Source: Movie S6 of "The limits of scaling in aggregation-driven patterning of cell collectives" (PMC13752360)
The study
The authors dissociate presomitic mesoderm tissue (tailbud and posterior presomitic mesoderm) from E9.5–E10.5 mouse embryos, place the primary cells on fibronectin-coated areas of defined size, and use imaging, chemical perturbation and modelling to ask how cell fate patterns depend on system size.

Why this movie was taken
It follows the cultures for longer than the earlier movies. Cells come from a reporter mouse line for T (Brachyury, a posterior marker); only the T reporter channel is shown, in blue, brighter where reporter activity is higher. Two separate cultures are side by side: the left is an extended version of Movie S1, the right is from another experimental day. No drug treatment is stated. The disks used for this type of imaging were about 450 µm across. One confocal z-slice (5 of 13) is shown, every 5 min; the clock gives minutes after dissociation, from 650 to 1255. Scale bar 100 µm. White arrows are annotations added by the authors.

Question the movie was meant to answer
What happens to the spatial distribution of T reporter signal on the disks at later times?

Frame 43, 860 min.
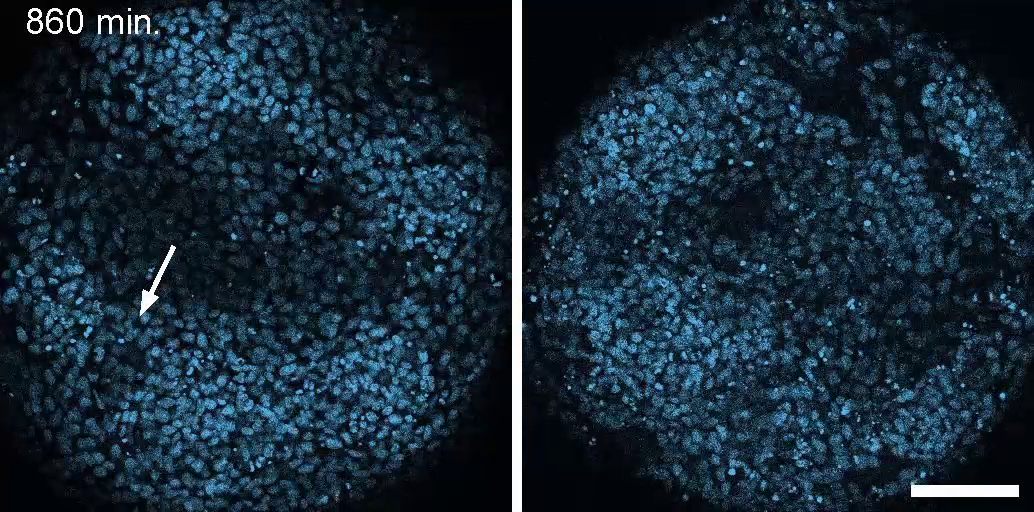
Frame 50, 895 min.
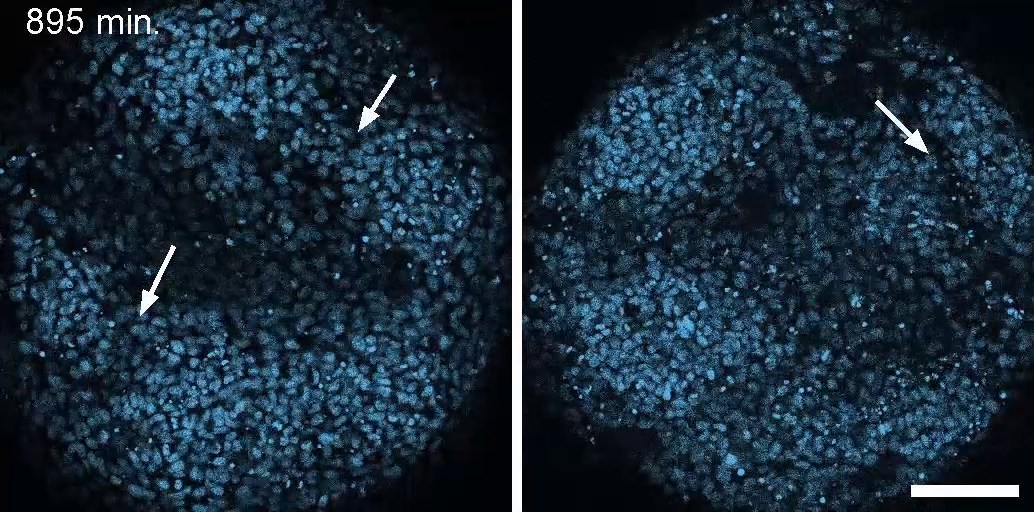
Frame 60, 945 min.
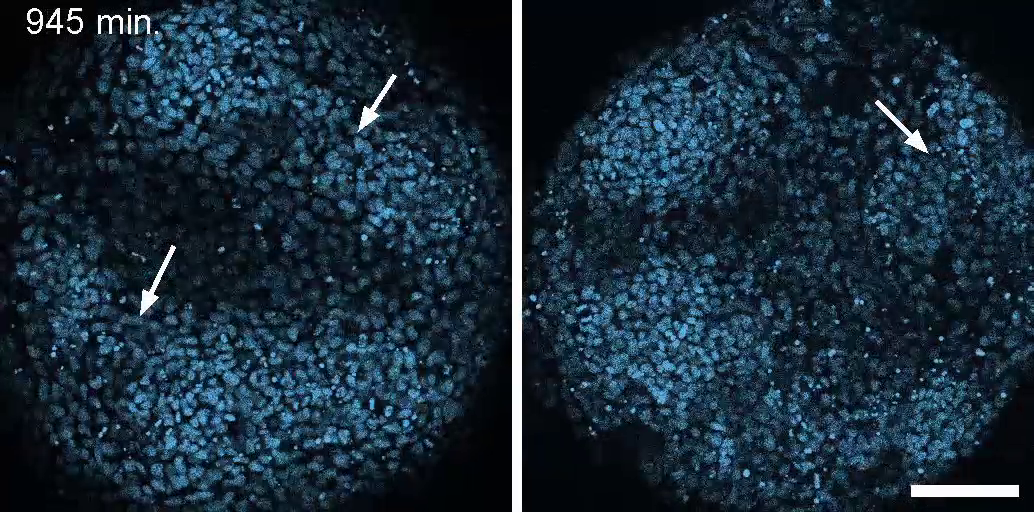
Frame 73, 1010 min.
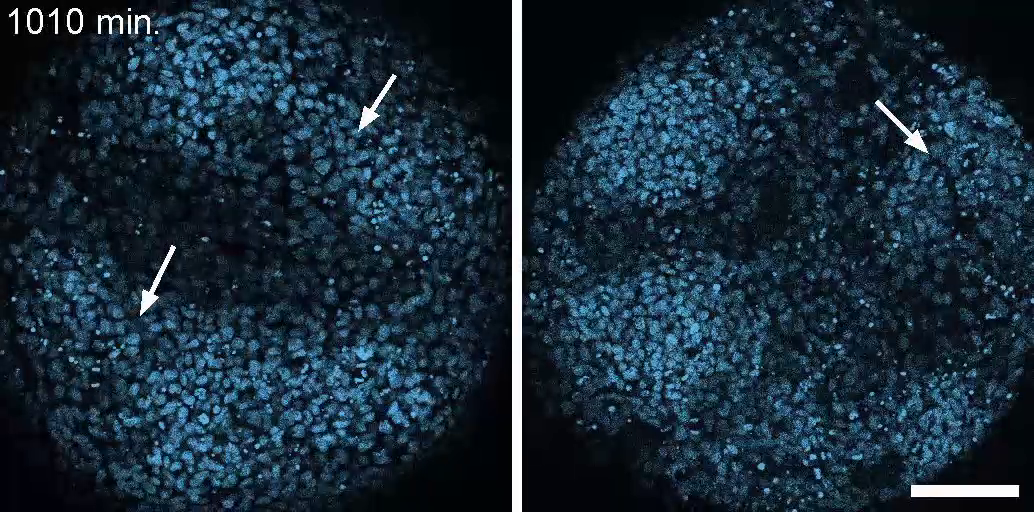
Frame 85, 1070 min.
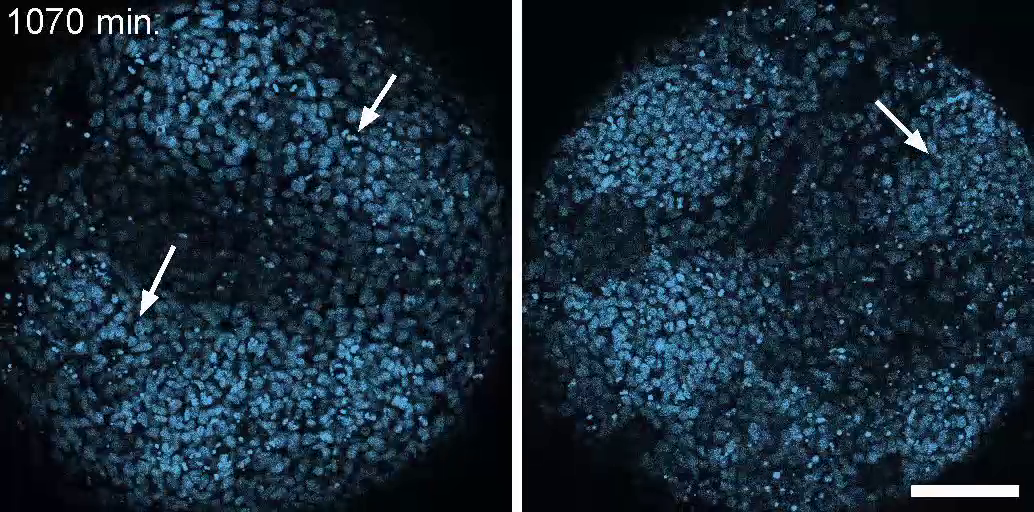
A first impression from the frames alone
T-high communities merge only after the tissue gap between them closes. Seen: a nucleus-poor slit separates two T-positive groups at 860 min, thins to a seam by 895 min and is gone by about 920 min. T then becomes continuous across the seam, and one rounded domain stands there by about 1070 min. The inner group moves toward the rim during closure. Closure clearly comes before T continuity, so mechanical contact may gate merging, followed by cohesion, mixing or contact-range T support. This is one event in one slice, so the order is solid here but the causal link is inference.

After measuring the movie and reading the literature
Two T domains meet as a cleft closes
In one mouse-cell culture two clusters of Brachyury-positive cells became one as a narrow cleft between them closed, but only one of three marked mergers looked like this and another pair stayed apart with no cleft at all, so closing a gap is not shown to control merging.

What cannot be settled comes first: contact was not manipulated, no cell was tracked, only 1 of 13 slices is shown, and no figure or supplement of the paper could be opened. The cause of the merging is therefore untested.

In 1 of the 3 mergers marked by the authors, a cleft separates a rim group and an inner group of T-positive cells and closes as they join. It narrows from about 51 um at 700 min to 34 at 860, 14 at 900 and zero by 940, and the groups come about 14 um closer over 820-925 min. Some of the inner group's motion is drift: my first draft had its sign wrong, and a synthetic test shows it runs the same way, about 4 um. The relative approach stands.

The first description needs two corrections. The cleft held about half the nuclear density of its flanks, in dim nuclei. And 'clearly before' is too strong. Nuclear T at the seam goes from 0.80 of the flanks at 910-925 min to 0.98 at 930-945, within about 20 min of closure, then dips to 0.87-0.89 at 990-1045. A smoothed bridge measure rises from 0.75 to 0.95 over about 170 min after closure, but had already reached 0.68 around the cleft's lower end while it was open. Both groups were bright from the start, and a space with few nuclei cannot carry nuclear signal, so part of the order is built in.

The idea that contact gates merging gets mixed counts. In 2 of 3 mergers a void went before the bridge rose. In the third, at the left disk's lower left, there was no measurable void from 650 min, yet the bridge passed 0.85 only near 1100. At the left disk's upper right, the bridge waited about 100 min after the void had nearly gone and ended near 0.8, an incomplete merger. And one comparison pair without a void, on the right disk, grew further apart (0.69 to 0.36). Unbroken tissue is thus neither quick nor sufficient; whether contact is necessary is not tested by these data.

The plain account is a coarsening merger, which the paper itself reports for this movie. The authors explain it by attraction between T-positive cells. This movie alone does not show that: T-low neighbours move the same way by similar amounts, and the inner group's motion is within the range of the whole disk, so bulk flow serves as well. Approach, contact and rounding is known from sorting simulations and cluster fusion. Only the cleft's timing is additional. Tracks with a nuclear marker through all slices would settle whether seam cells gain T or are replaced.

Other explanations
1) Contact gates merging, about 5% as a general rule. For: in 2 of 3 mergers (right arrow, left upper-right) the void went before the bridge rose. Against: in 1 of 3 (left lower-left) there was no measurable void (18 um2 or less) from 650 min, yet the bridge stayed at 0.59-0.79 to about 1045 and exceeded 0.85 only from about 1100; left upper-right waited about 100 min after its void was nearly gone (850-870) and its bridge ended near 0.8, an incomplete merger; and the 1 comparison pair (right disk, upper-left and lower-left groups, chosen by me) had tissue without a void (19 um2 or less to at least 1120 min) while its bridge fell from 0.69 to about 0.5, then 0.36 by about 1210. Part of the order is built in: a space with few nuclei cannot carry nuclear signal. The direct test (block adhesion or separate groups) cannot be run here.
2) Bulk tissue flow or drift closes a culture defect and merging is incidental, about 45% as the main cause of the motion (a sub-case of the best explanation). For: T-low neighbours and the whole disk move the same way. Against: the rim group does not move along the axis, so local approach is more than rigid drift.
3) T rises in place in seam cells, about 15% as a contributor. For: seam density 42 per 1e4 um2 at 870-925 against 45-53 in the flanks while T ratio is 0.70-0.80. Against: few nuclei, density already 37 in some earlier windows, parity not held at 990-1045; bright cells may simply move in. No tracks.
4) Gap confined to this slice or a focus effect, about 15%. For: 1 of 13 slices, dim haze inside early on. Against: sharp edges, debris specks inside, neighbours in focus.

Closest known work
Nearest: PMC13752360 (source, opened): the same event reported as a T+ spot merger and coarsening; what is left is only the description of the cleft and its timing. PMC8389523 (opened, passages): simulated cell sorting by diffusion and coalescence of rounded domains; no T and no gap. PMC10483614 (opened, passages): cancer clusters approach by outgrowths, touch and round up, the same order; 3D matrix, days, no fate marker. PMC4752819 (opened, passages): original ePSM paper, multiple T-high foci about 242 um apart; no late fusion in the passages read. PMC9033300 (search result only): collective movement in gastruloids.

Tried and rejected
Dense optical flow gave no output; replaced by block matching, repeated with two more windows and a disk-wide field. My first reading of the drift sign was wrong and is corrected by a synthetic shift. Bottleneck on single frames was noisy and in one frame (870 min) spoke against the order; repeated with 25-30 min means, other pairs and other smoothing and a within-group ceiling. Brightness and saturation steady. S4 looked at, not scored. Seam tracker frozen after 930 min, so later seam ratios are at a fixed position.

